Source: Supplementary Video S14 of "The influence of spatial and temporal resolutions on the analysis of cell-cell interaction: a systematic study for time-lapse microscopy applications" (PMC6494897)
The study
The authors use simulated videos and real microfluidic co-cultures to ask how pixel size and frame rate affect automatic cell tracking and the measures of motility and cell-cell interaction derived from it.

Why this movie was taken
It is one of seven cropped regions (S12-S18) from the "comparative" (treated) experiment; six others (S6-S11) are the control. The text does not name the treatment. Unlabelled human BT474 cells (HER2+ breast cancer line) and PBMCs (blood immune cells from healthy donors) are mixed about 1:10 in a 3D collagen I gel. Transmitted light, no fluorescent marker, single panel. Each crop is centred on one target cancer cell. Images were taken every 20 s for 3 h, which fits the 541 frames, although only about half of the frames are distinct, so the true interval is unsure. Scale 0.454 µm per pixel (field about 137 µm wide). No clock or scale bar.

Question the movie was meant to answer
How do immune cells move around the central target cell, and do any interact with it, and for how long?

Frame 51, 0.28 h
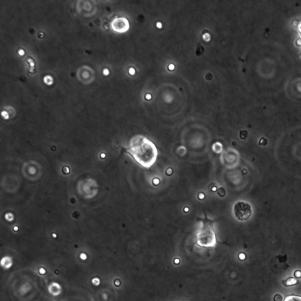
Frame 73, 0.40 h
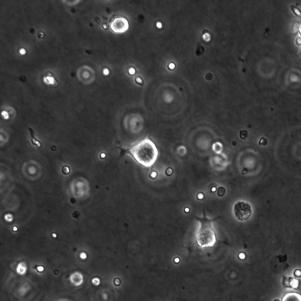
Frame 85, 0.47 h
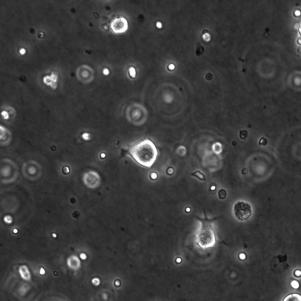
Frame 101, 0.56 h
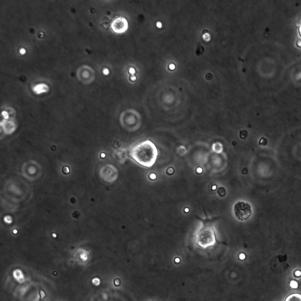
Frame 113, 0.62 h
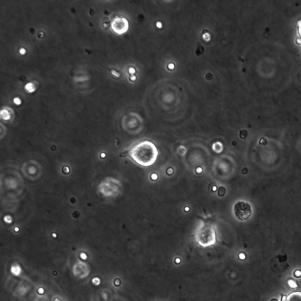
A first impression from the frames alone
A small 'resting' neighbour steps up to the target, stays about 50 minutes, then steps back to its old place. Seen: between 0.28 and 0.40 h this body moves roughly 2.5 µm (by eye) toward the target's lower rim. It keeps that position in every sampled frame to 1.20 h, and by 1.28 h is back almost exactly where it began. A grey body about 6 µm away does not move, so stage drift or bulk gel shift is unlikely. While displaced, it lies only about 2-3 µm from the target's rim, for longer than any visit listed in the notes (about 15-16 min at most). At 2.09 h it stretches toward the target again, then rounds up. The first step coincides with the target becoming angular as the first visitor leaves, and the return coincides with the target's smoothing to a teardrop at 1.28-1.31 h. Inference: either a live, tethered lymphocyte switches between two pockets, or the target pulls and then releases a fibre or thin process attached to it. The match with target shape is imperfect: the target was also a teardrop near 0.62-0.77 h while the body stayed displaced.

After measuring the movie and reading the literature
A small body hops over and back
A tiny bright body beside a cancer cell hopped about 2 micrometres towards it, stayed about 50 minutes and hopped back, but the cancer cell's edge did not move with it and two similar hops in other movies went away from the nearest or central cancer cell.

The cause of this hop cannot be tested here: the collagen, any tether and the body's identity are invisible in unlabelled transmitted light. One support I first gave, a soft direction of movement, failed its control: bodies that step and bodies that do not show the same jitter ratio, 1.60 and 1.64.

The movement itself is real. One bright body, with a core about 2.9 µm across, moved towards the target cancer cell in about 3 minutes (frames 59-68), overshot, settled 2.2 µm from its start, stayed about 150 frames, some 50 minutes at the stated rate, and returned mostly in frames 218-225 to within about 0.3 px. Reference spots did not step, drift was under 1 px, and the track is unbroken.

The tie to the target is weak. The hop is radial, and the body came within about 1-2.7 µm of the rim. But at 2 of 2 steps the target's facing rim did not jump. The target was angular before the first step, and its top corner faded after most of the return. When the target later narrowed the gap itself, the body did not step.

How unusual is it? Of 111 mostly still bodies in six movies, 9 were flagged with a lasting step and 3 went out and back, in S14, S15 and S8. One flagged step is a tracking error and three small ones were not checked by eye. The S8 body lies about 34 µm from the central target and stepped away from it, in a control movie. The S15 body stepped away from the cancer cell beside it. So 1 of 3 hops went towards a cancer cell.

The first reader missed a defocused immune cell that passed under the body during the outward step. It may have been the trigger. Yet the strongest later passage, frames 151-181, caused no step, nothing touched the body at its return, and another S14 body stepped with no visible passer.

The reading I prefer, at about 55%, is a loosely held body switching between two resting places without help from the target. Pores or fibres are inference. Brief stretching allows a small living cell. The nearest opened paper shows NK cells in collagen arresting and moving in turn. The source paper's text, supplement and Fig 6 do not describe the hop. What remains is a small curiosity: a resting body near a target may be counted as an interaction by distance alone.

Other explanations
1) A passing cell in another plane triggers the outward step: about 25%. For: a defocused glow with rings lies on the body at frames 48-58 and to its right at 62-76, as it steps; S15 body (115,153) steps as a cell passes. Against: the strongest passage, frames 151-181 (34 grey levels above base; the only other detected is 445-450), gives no step, so 1 of 3 passages (1 seen by eye, 2 detected) goes with a step; the detector itself missed the frame 48-76 glow; nothing touches the body at the return; S14 body (22,51) steps about 7 px over frames 373-388 with no visible passer. 2) The target pulls, then releases, a fibre or thin process: about 13%. For: radial direction, overshoot, exact return. Against: no rim movement at 2 of 2 steps, target shape change before the first and after the second, no tether seen, 2 of 3 hops go away from cancer cells. A thin process could pull without moving the rim, so not excluded. 3) Immune visit or contact with the target: about 5%. Bright core only 2.9 µm across, no clear contact or target response. 4) Drift, body swap or tracking error: about 2%.

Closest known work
Nearest: PMC6650390 (opened). NK cells in collagen alternate between arrest and movement, some confined to a small volume and rounder, about 106 min per mode on average. Same: arrest and confinement in collagen. Differs: identified NK cells, no two-position hop with exact return. PMC6478854 (opened): contracting fibroblasts drag beads and macrophages with the matrix; here nearby spots stay put. PMC9098560 (opened): migrating bladder cancer cells push, pull and relax fibres; no neighbouring body tracked. PMC5895587 (opened): B lymphocyte motility depends on matrix; passages read show no such hop. PMC7569880 (abstract only): simulated mesh-sized tracers hop. PMC5630614 (abstract only): leukocytes moving through microfluidic channels. Left as new: only the description of 3 small bodies returning to their old place, cause unknown.

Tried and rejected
Drift. Body swap. Soft-axis explanation: not specific to stepping bodies. Passing cell as sole cause: frames 151-181 passage gives no step. Rim-body cross-correlation: lag-dependent, -0.5 to 0.28, spoiled by slow trends and by rim and body merging at frames 71-79; not used. Grey-body match poor after frame 350. First tracking script crashed. S6 event of 18.6 px not checked by eye. S14 (132,73) step rejected as a tracking error. No treated-control rate claimed: 8 of 98 flagged bodies and 2 out-and-back hops would be hard to interpret with 3 movies a side at most.

